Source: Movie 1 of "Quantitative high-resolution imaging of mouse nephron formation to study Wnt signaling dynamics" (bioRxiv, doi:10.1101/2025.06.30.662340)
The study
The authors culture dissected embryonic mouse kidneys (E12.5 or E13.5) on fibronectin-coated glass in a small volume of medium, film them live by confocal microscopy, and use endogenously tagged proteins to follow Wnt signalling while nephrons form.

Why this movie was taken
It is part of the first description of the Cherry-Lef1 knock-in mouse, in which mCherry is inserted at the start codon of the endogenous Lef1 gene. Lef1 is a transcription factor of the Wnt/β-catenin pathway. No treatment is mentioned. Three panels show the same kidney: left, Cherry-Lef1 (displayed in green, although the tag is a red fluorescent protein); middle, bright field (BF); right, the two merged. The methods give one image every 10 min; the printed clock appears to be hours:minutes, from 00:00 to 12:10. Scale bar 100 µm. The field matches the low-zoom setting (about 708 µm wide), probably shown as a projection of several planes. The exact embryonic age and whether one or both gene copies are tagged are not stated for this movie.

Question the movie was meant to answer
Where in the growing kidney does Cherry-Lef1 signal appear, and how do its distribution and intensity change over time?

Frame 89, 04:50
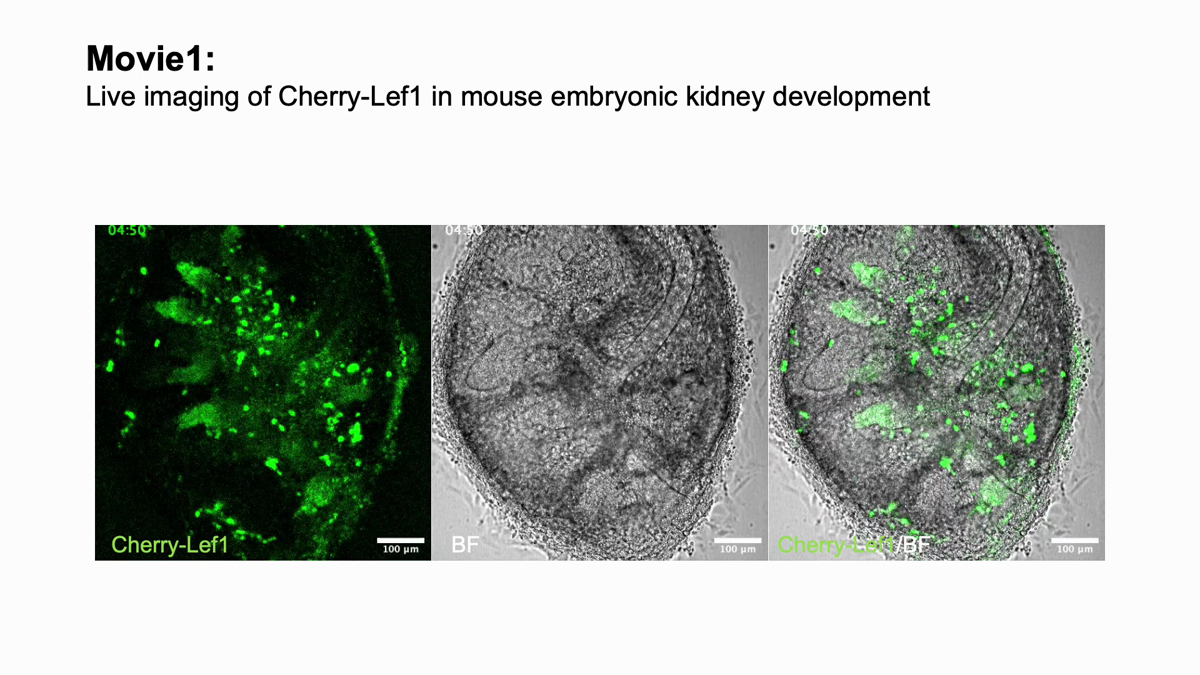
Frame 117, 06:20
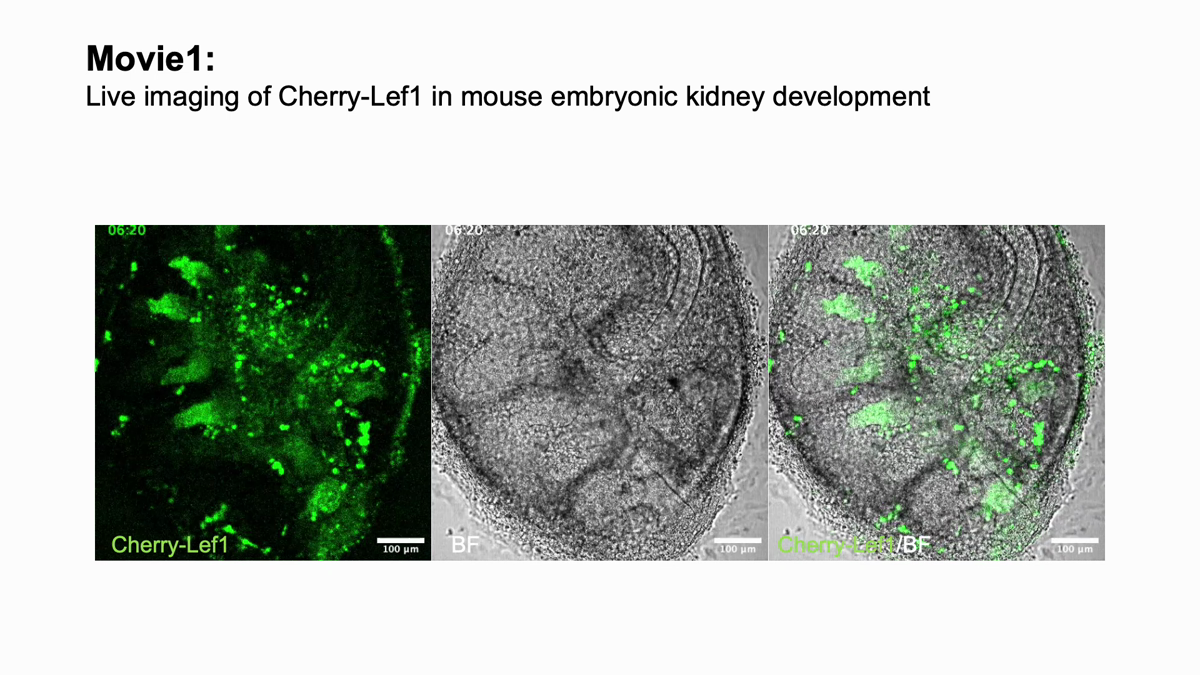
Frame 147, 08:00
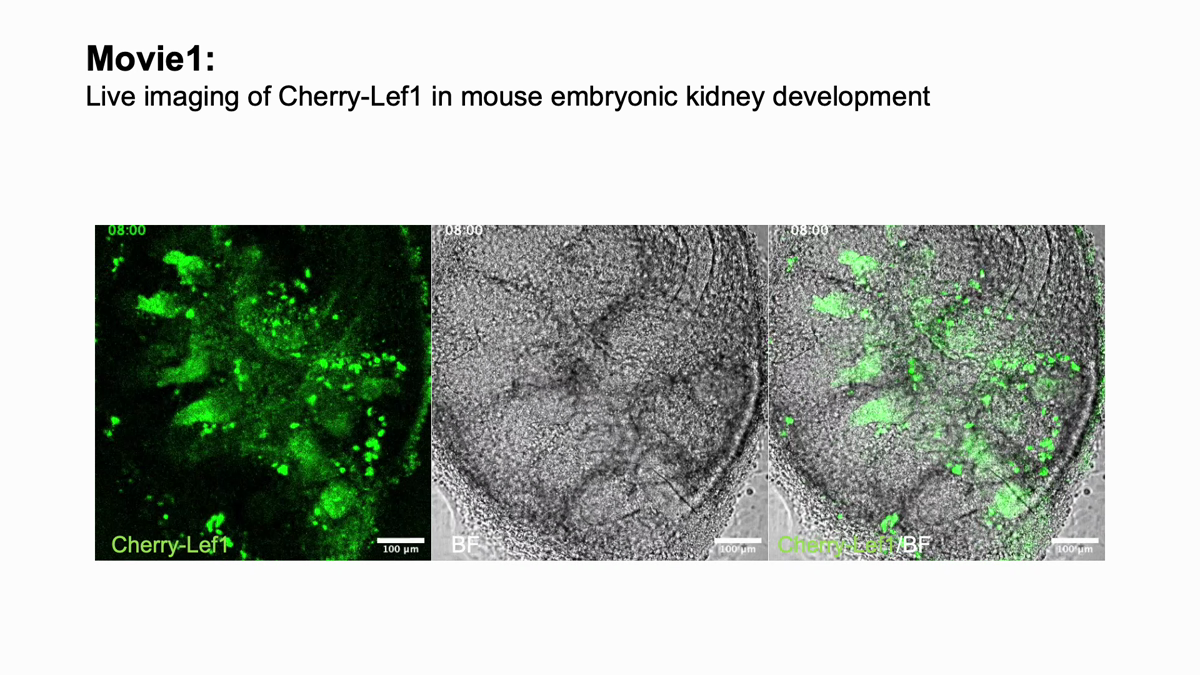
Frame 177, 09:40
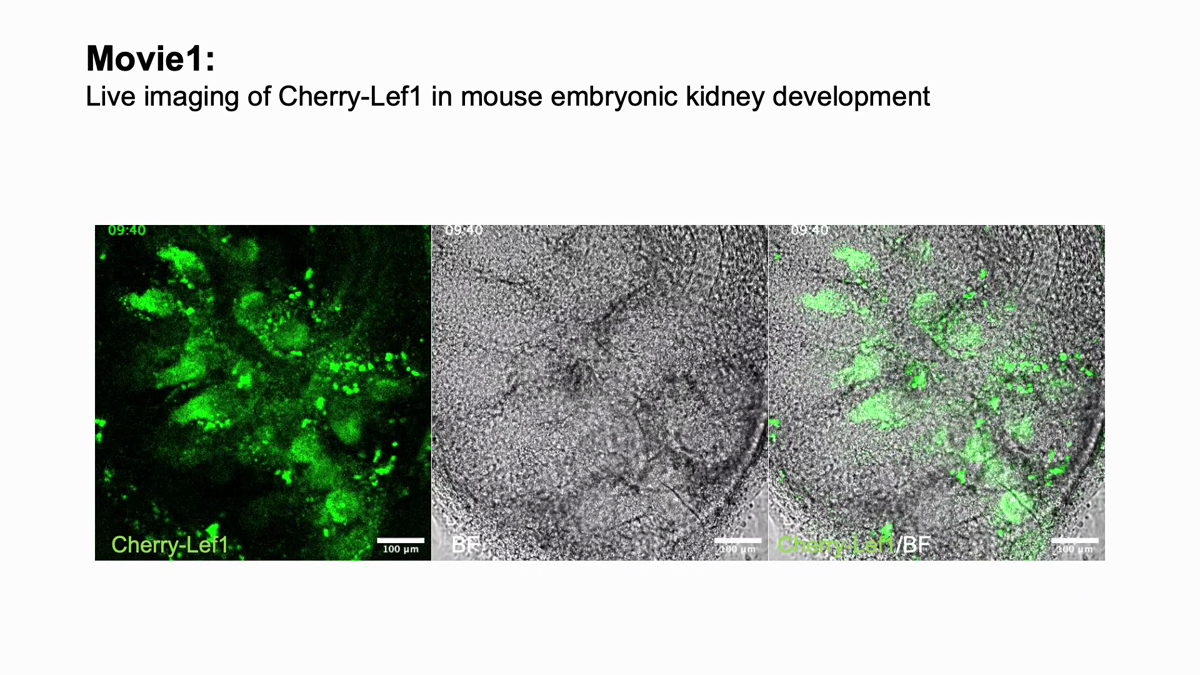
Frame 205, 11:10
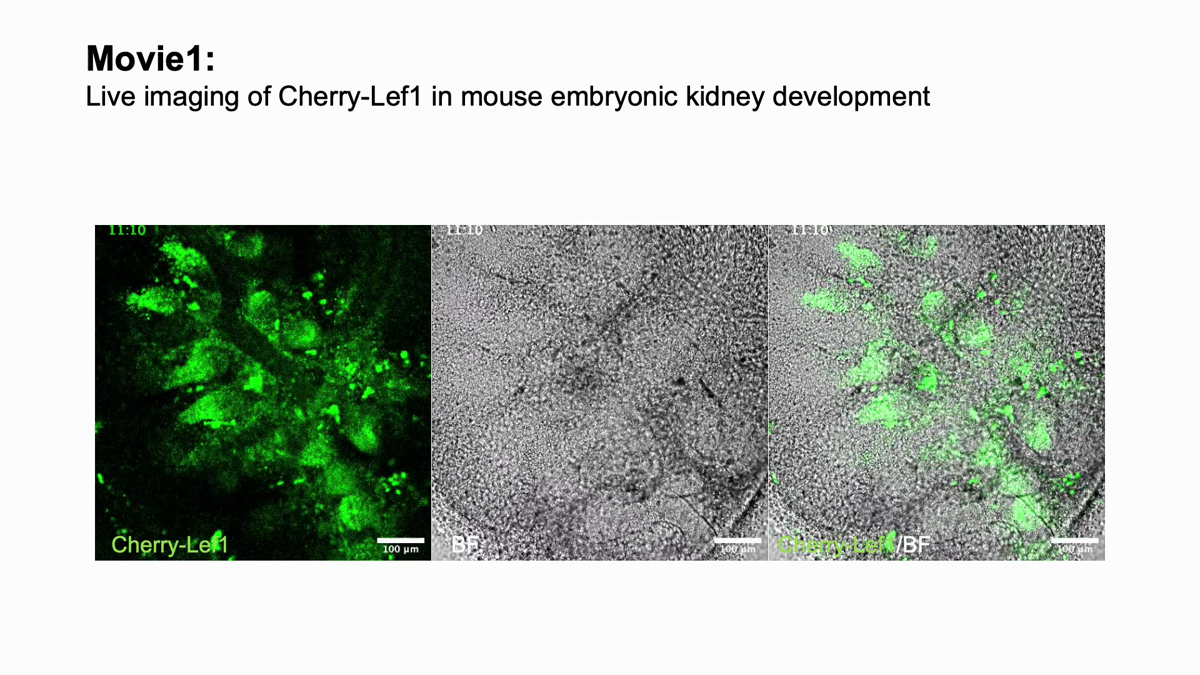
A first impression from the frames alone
Nephron domains seem to appear in the reverse of the expected radial order: outer sites first, interior sites last. The four wedges nearest the convex margin are distinct by about 06:20. The central pair and the wedge deep to the flank resolve only between about 08:00 and 11:10, although they lie closer to the trunk. From established knowledge, nephrons are added centrifugally, so inner ones should be older. Two inferences are possible. The interior domains may belong to upward- or downward-facing tips of the 3D bud tree that enter the imaged depth as the explant thins. Alternatively, they may be real late inductions on lateral or delayed tips in culture. The choice decides whether Lef1 timing in this movie can be read as nephron age, and the notes treat the staggering mainly as asynchronous induction.

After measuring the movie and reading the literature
Late inner nephron signals: probably depth, not age
In one cultured kidney, four of six inner or flank nephron signals became clear hours after the outer ones, but a collecting-duct trunk that must already have existed came into view over overlapping hours, so the order probably reflects deep tissue becoming visible and cannot be read as nephron age.

The decisive test, following each Lef1 domain through separate z-planes, cannot be run on these projected movies. What follows is one kidney and display values.

Nephrons are added at the tips of a branching tree, so inner ones are usually older. The first reader saw the reverse. The timing is partly there: 4 of 6 interior or flank sites first cross the Lef1 threshold at 5.5-8.3 h, whereas 3 of 4 outer wedges are above it at 00:00 and the fourth crosses at 2.3 h. It is not a general radial rule. One interior site is bright at 00:00, fades and returns, and one flank site appears by 3 h.

Does late mean young? Movie 2 shows the same kidney with β-catenin-Venus, which marks the duct tree and offers a structure of known age. The trunk joining the ureter to the outer tips must predate those tips, and a kidney stained before culture has a continuous tree. Yet the one trunk segment measured stays near blank level until about 3 h, emerges at 4-5 h and passes half its final contrast at about 7 h, while the ureter is seen at once. Visibility appears to creep along the ureter, through the branch point and towards nearby lumens. Landmarks meanwhile spread 1.37-fold. Seen: a structure that should already exist appears late in the same region. Inferred: the explant flattens and deep tissue enters the visible slab. Low-volume glass culture is known to spread kidneys, with surface tension proposed as the force.

Several results limit this. The trunk starts to show before most late Lef1 sites, so the windows overlap without coinciding. A general rise in Venus signal may contribute. I first argued that interior sites were old because β-catenin accompanied Lef1 without a lag. That does not discriminate: the only outer wedge where the lag can be read, O3, shows just 0.7 h. It remains true that three late sites carry a β-catenin spot around the time Lef1 becomes legible. The fourth, left of the trunk, does not by 12 h, and may be a true late induction or non-epithelial cells.

I put depth at about 75% for three late sites and about 50% for the fourth. All six source figure files were opened; the paper plots profiles along four nephrons but does not compare inner with outer onset or discuss depth. The lesson is modest: in this low-zoom view, first appearance of Lef1 should not be read as nephron age.

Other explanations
1. Real late induction at interior or lateral tips: about 15% for I1, I2, F1; about 35% for I3. For: steep Lef1 rise from about 7 h; I3 lacks β-catenin. Against: the old trunk emerges in an overlapping window; lumen-like β-catenin spots at 3 of 4. Not excluded.
2. Rising reporter or tissue signal unmasking dim sites: can add. For: 4 of 4 outer wedges also brighten, and Venus background near the lower margin rises from 106 to 174, so a general Venus rise may contribute to the trunk's appearance. Against as sole cause: blank Lef1 median stays 8-11; C and B fade then recover.
3. Masking by bright bead-like cells over I1/I2. Real hindrance before about 7 h; does not explain the trunk, seen in the other channel.
4. I3 as Lef1-positive stroma or packed non-epithelial cells, about 15%: untested.
5. Splice or drift artefact: unlikely; regular duplicate frames and smooth steps in the interval used.

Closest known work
Nearest: PMC2866658 (Sebinger 2010; opened, passages): kidneys on glass in low volume spread, and surface tension is proposed to flatten them. Same culture principle and inferred mechanism; no Lef1 and, in the passages read, nothing on apparent nephron onset. Left as new: only the demonstration in one kidney that a pre-existing trunk and 4 late Lef1 sites come into view in overlapping windows, a caution about reading this movie.
PMC4452498 (review; opened, passages): culture makes a 3D kidney 2D and bud morphology differs from in vivo; no timing.
PMC5358112 (FiZD; opened, passages): limits thickness because it degrades imaging; compression from the start.
PMC3017038 (TCF/Lef:H2B-GFP; opened, passages): reporter in collecting ducts; no nephron order.
PMC6115188 (abstract opening only): branching and nephron formation; context.

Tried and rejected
The β-catenin-lag argument: rejected as a discriminator because outer O3 also shows almost no lag; O1, O2 and O4 cannot be read, being at or near threshold from the start. ImageJ 'Fire' and matplotlib tables did not invert the Venus colours, so red display value was used (not linear). A first negative site landed on a bud tip in Venus; replaced by four blanks, which pick up growing tubes after about 8.5 h (maximum 20-42), so only earlier blanks count. Width threshold failed. Literature searches found no paper on reversed apparent nephron order.

